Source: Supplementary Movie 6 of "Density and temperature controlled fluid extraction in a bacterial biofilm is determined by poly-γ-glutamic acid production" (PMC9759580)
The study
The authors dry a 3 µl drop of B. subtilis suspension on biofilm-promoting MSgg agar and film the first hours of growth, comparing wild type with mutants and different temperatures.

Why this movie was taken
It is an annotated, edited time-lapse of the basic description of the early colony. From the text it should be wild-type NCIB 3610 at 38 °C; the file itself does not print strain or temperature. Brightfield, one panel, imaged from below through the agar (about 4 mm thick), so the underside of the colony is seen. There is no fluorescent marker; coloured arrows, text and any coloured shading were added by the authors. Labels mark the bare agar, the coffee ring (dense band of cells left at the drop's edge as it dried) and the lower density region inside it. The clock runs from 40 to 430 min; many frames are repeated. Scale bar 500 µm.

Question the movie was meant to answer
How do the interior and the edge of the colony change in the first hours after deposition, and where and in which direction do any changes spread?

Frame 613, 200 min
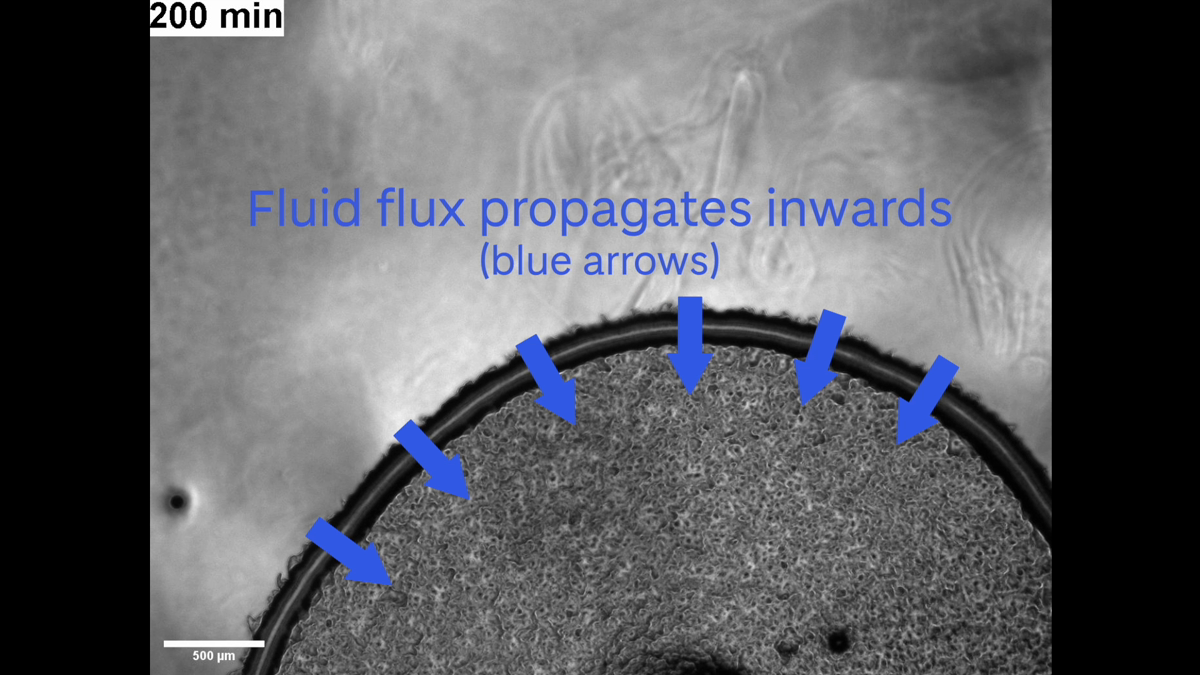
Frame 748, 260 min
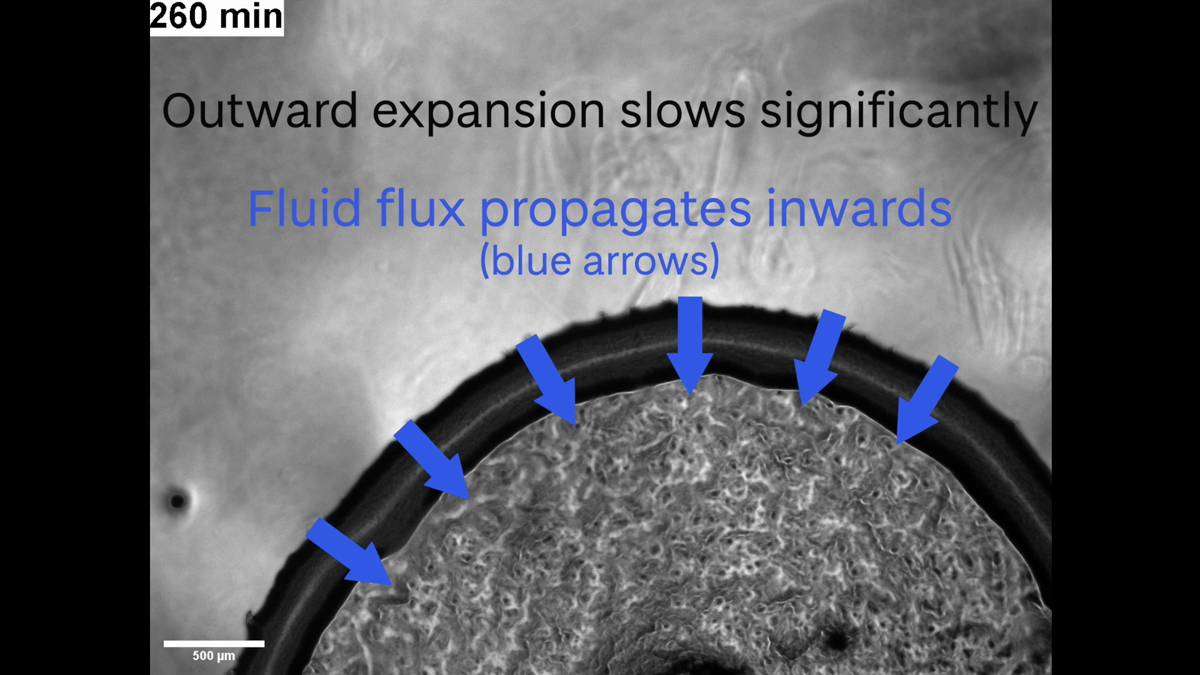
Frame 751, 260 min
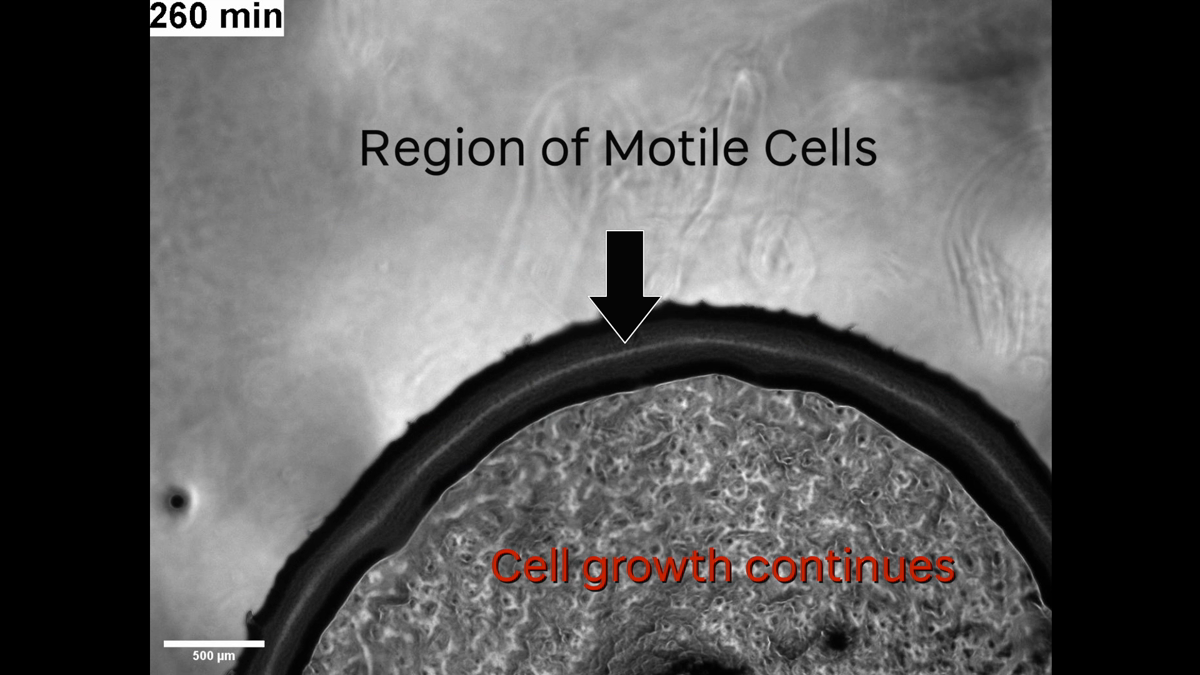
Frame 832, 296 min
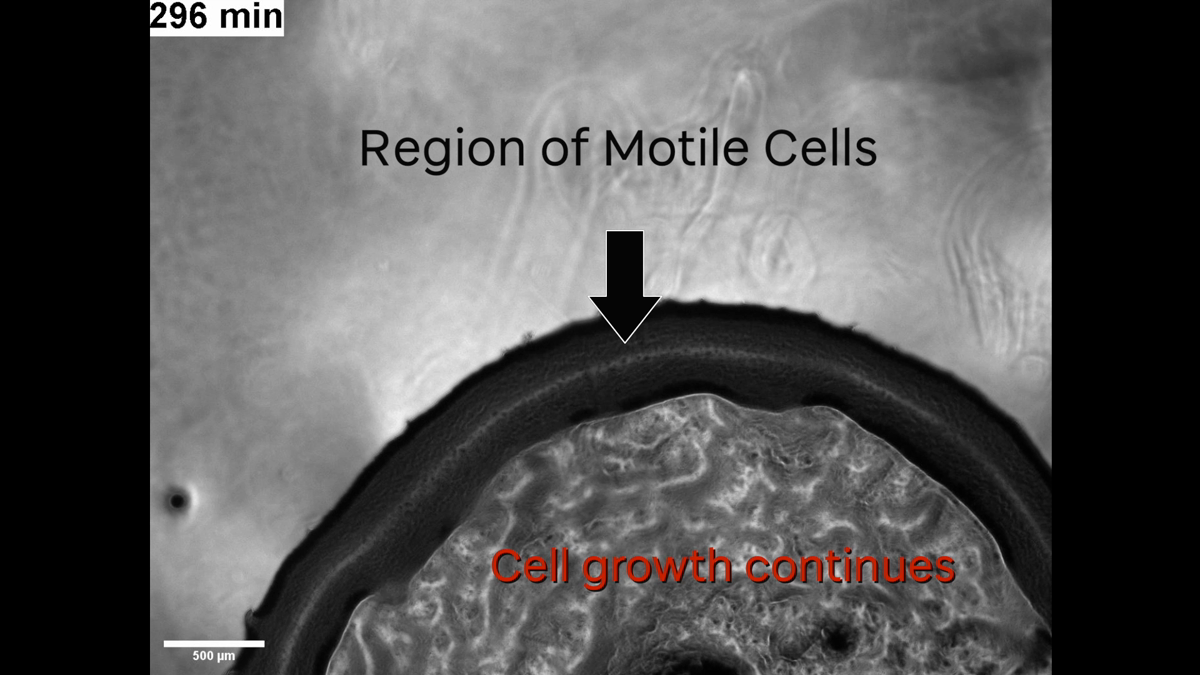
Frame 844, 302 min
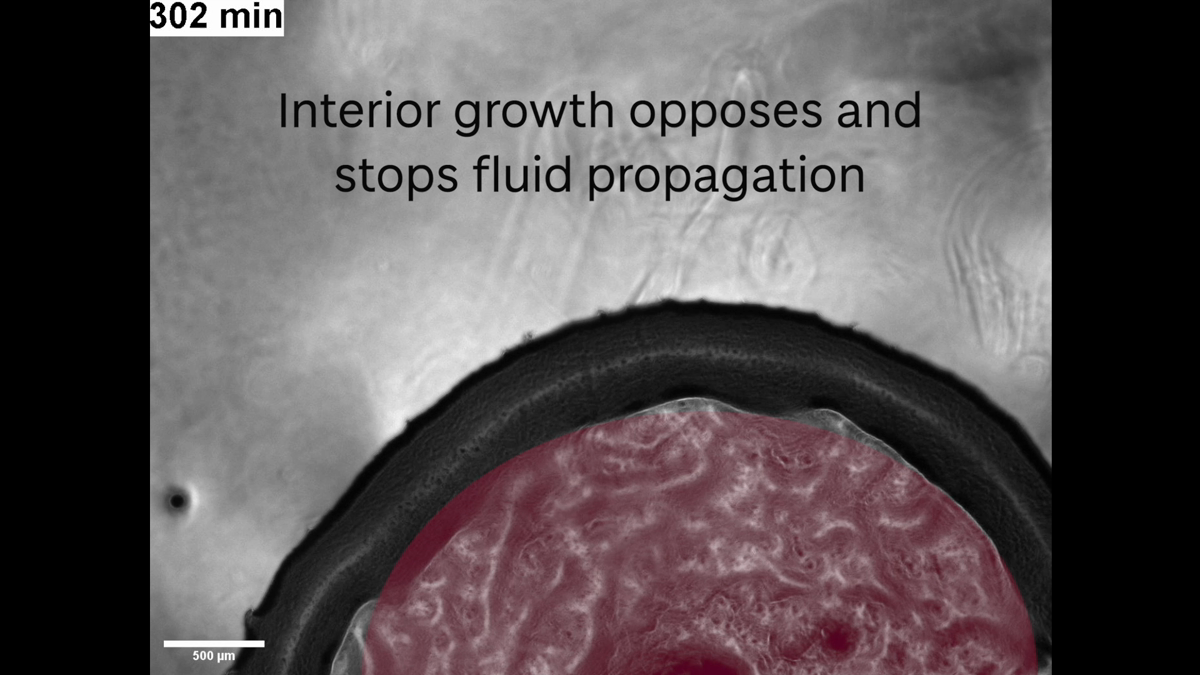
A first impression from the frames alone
The interior mesh coarsens strongly into worm-like bands and smooth islands before the ridge arrives. Seen: the fine, even mesh at 200 min becomes worm-like by 232-260 min, then smooth patches bounded by pale bands and nested oval contours by 288-316 min. Coarsening is earliest near the rim and the denser centre stays fine longer. The growing length scale is not explained by the ridge alone, because the ridge margin is still sharp and some distance away. Inference: it resembles domain coarsening in a thin liquid film, or buckling of a compressed growing layer. A precursor film or diffusing surfactant such as surfactin could drive the rim-to-centre order.

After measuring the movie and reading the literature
Cell mesh coarsens nearly everywhere at once
In the one wild-type colony measured, the thin bacterial layer inside the wet ring changed from a fine mesh to broad bands and smooth patches almost everywhere at once, and a strip of cells with no inward-moving wet ring did the same, so a signal sent ahead from the rim is not needed; the cause itself is untested.

What is missing comes first: no movie measures layer height, wetness or PGA, and no pgsB or srfAA interior could be examined. The cause is untested. One published picture also goes against a simple account: the tasA mutant forms a wet ridge, yet its interior still looks fine-grained at 356 min.

The change itself is real in this colony. Around 200 min the interior is a fine, even mesh; by 290-300 min it is pale bands, smooth islands and nested ovals. With the wet ridge masked, the length index rose 1.8 to 2.2-fold in 12 of 12 sectors. Blur does not explain it, because broad-scale contrast rises several-fold while blur lowers every band. Movie 1 is the same colony without labels, so it is not a repeat.

The proposed spread from rim to centre is weak. Near the ridge the mesh is coarser in 10 of 12 sectors at 238-246 min, by about 7%, but in only 4 of 12 at 270 min. The innermost zone does lag. Early cell coverage predicts timing only weakly. The ridge advances about 2.6 um/min, while the layer 110 um or more ahead shows no inward motion, with a control that recovers about 0.5 um/min. Compression by the ridge is therefore unlikely.

The most informative comparison is one homogeneous strip without a coffee ring. It runs through mesh, worm-like bands and smooth dark film with no ridge entering from its rim. All 12 of 12 lengthwise bins coarsen, crossing the threshold within frames 81-86. Against full simultaneity, the later darkening moves along the strip over frames 84-91. One epsA-O colony also coarsens, so EPS is not required. sinR could not be judged. Independent repeats are thus 2 of 5 movies opened.

The best reading, about even odds, is local: cells pile up and take up fluid, so gaps close and patches merge. This fits the authors' density-dependent, PGA-linked fluid extraction. Buckling and multilayering of matrix-bound chains in place is a serious rival, given the tasA still and earlier work on chained B. subtilis. A surfactant ahead of the ridge could make a small local contribution but is not needed; surfactin is not required for the paper's fluidisation plateau.

The source shows the pattern in Fig. 1c and Supplementary Figs 5 and 7 but the text read does not describe it. I found no description elsewhere in a limited search. What remains new is a measured, modest detail; the first reader's driver is not supported.

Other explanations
1. Precursor film or diffusing surfactant as main driver (about 10%; up to about 25% as a small near-ridge contribution). For: near-ridge lead in 10 of 12 sectors at 238-246 min; in epsA-O 36 px near the margin against 28-30 inside at frame 100. Against: lead lost by 270 min; strip has the sequence without an inward ridge; tasA still has a ridge without it. srfAA keeps the fluidisation plateau, but its interior is not shown. 2. Compression buckling by the ridge (about 5%). Against: no inward motion of the layer 110 um or more ahead, with a control that detects about 0.5 um/min. 3. Growth buckling or multilayering of matrix-bound chains in place (about 25%). For: chained B. subtilis buckles into circular multilayers, nested ovals here, and the possible tasA absence. Against: no cell resolution; that work was at 21 C over hours to days. 4. Optical effect of a thicker film alone (about 7%). Against: long-wave power rises, unlike blur; lensing could still exaggerate it. 5. EPS-driven phase separation (<3%): present in epsA-O (1 movie).

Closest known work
Nearest opened: PMC9759580 (source; text and figures opened): same colonies, density-dependent local fluid uptake; pictures the interior pattern without describing it. PMC6533293 (Yaman 2019; passages opened): chained B. subtilis buckles locally and makes multilayered circles and domains; differs in cold single-founder colonies, no wet ridge. Left as new: timing and length scale of the interior coarsening, its weak dependence on ridge distance, and its occurrence in a strip without an inward ridge. Seen only as search openings, not opened: PMC9200279 (swarm-to-biofilm nucleation), PMC7963483 (multilayer islands under kanamycin), PMC4613199 (biosurfactant film flow over a swarm), PMC12934947 (matrix gel transition).

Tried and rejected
First margin detector locked onto the bright line in the ridge; widened. Unmasked index exaggerated the near-rim lead (93 against 78 um at 246 min); masking reduced it (85 against 78), sector bootstrap put it at +5.7. One combined script gave no output and was split. sinR intended as low-fluid control but opaque. MOESM10 is a 30-s clip. Late strip values (frame 92, SD 5-7) not used because contrast is gone. Earlier wording that the strip is without any gradient was dropped after the lengthwise test. Two searches returned mainly off-topic papers.

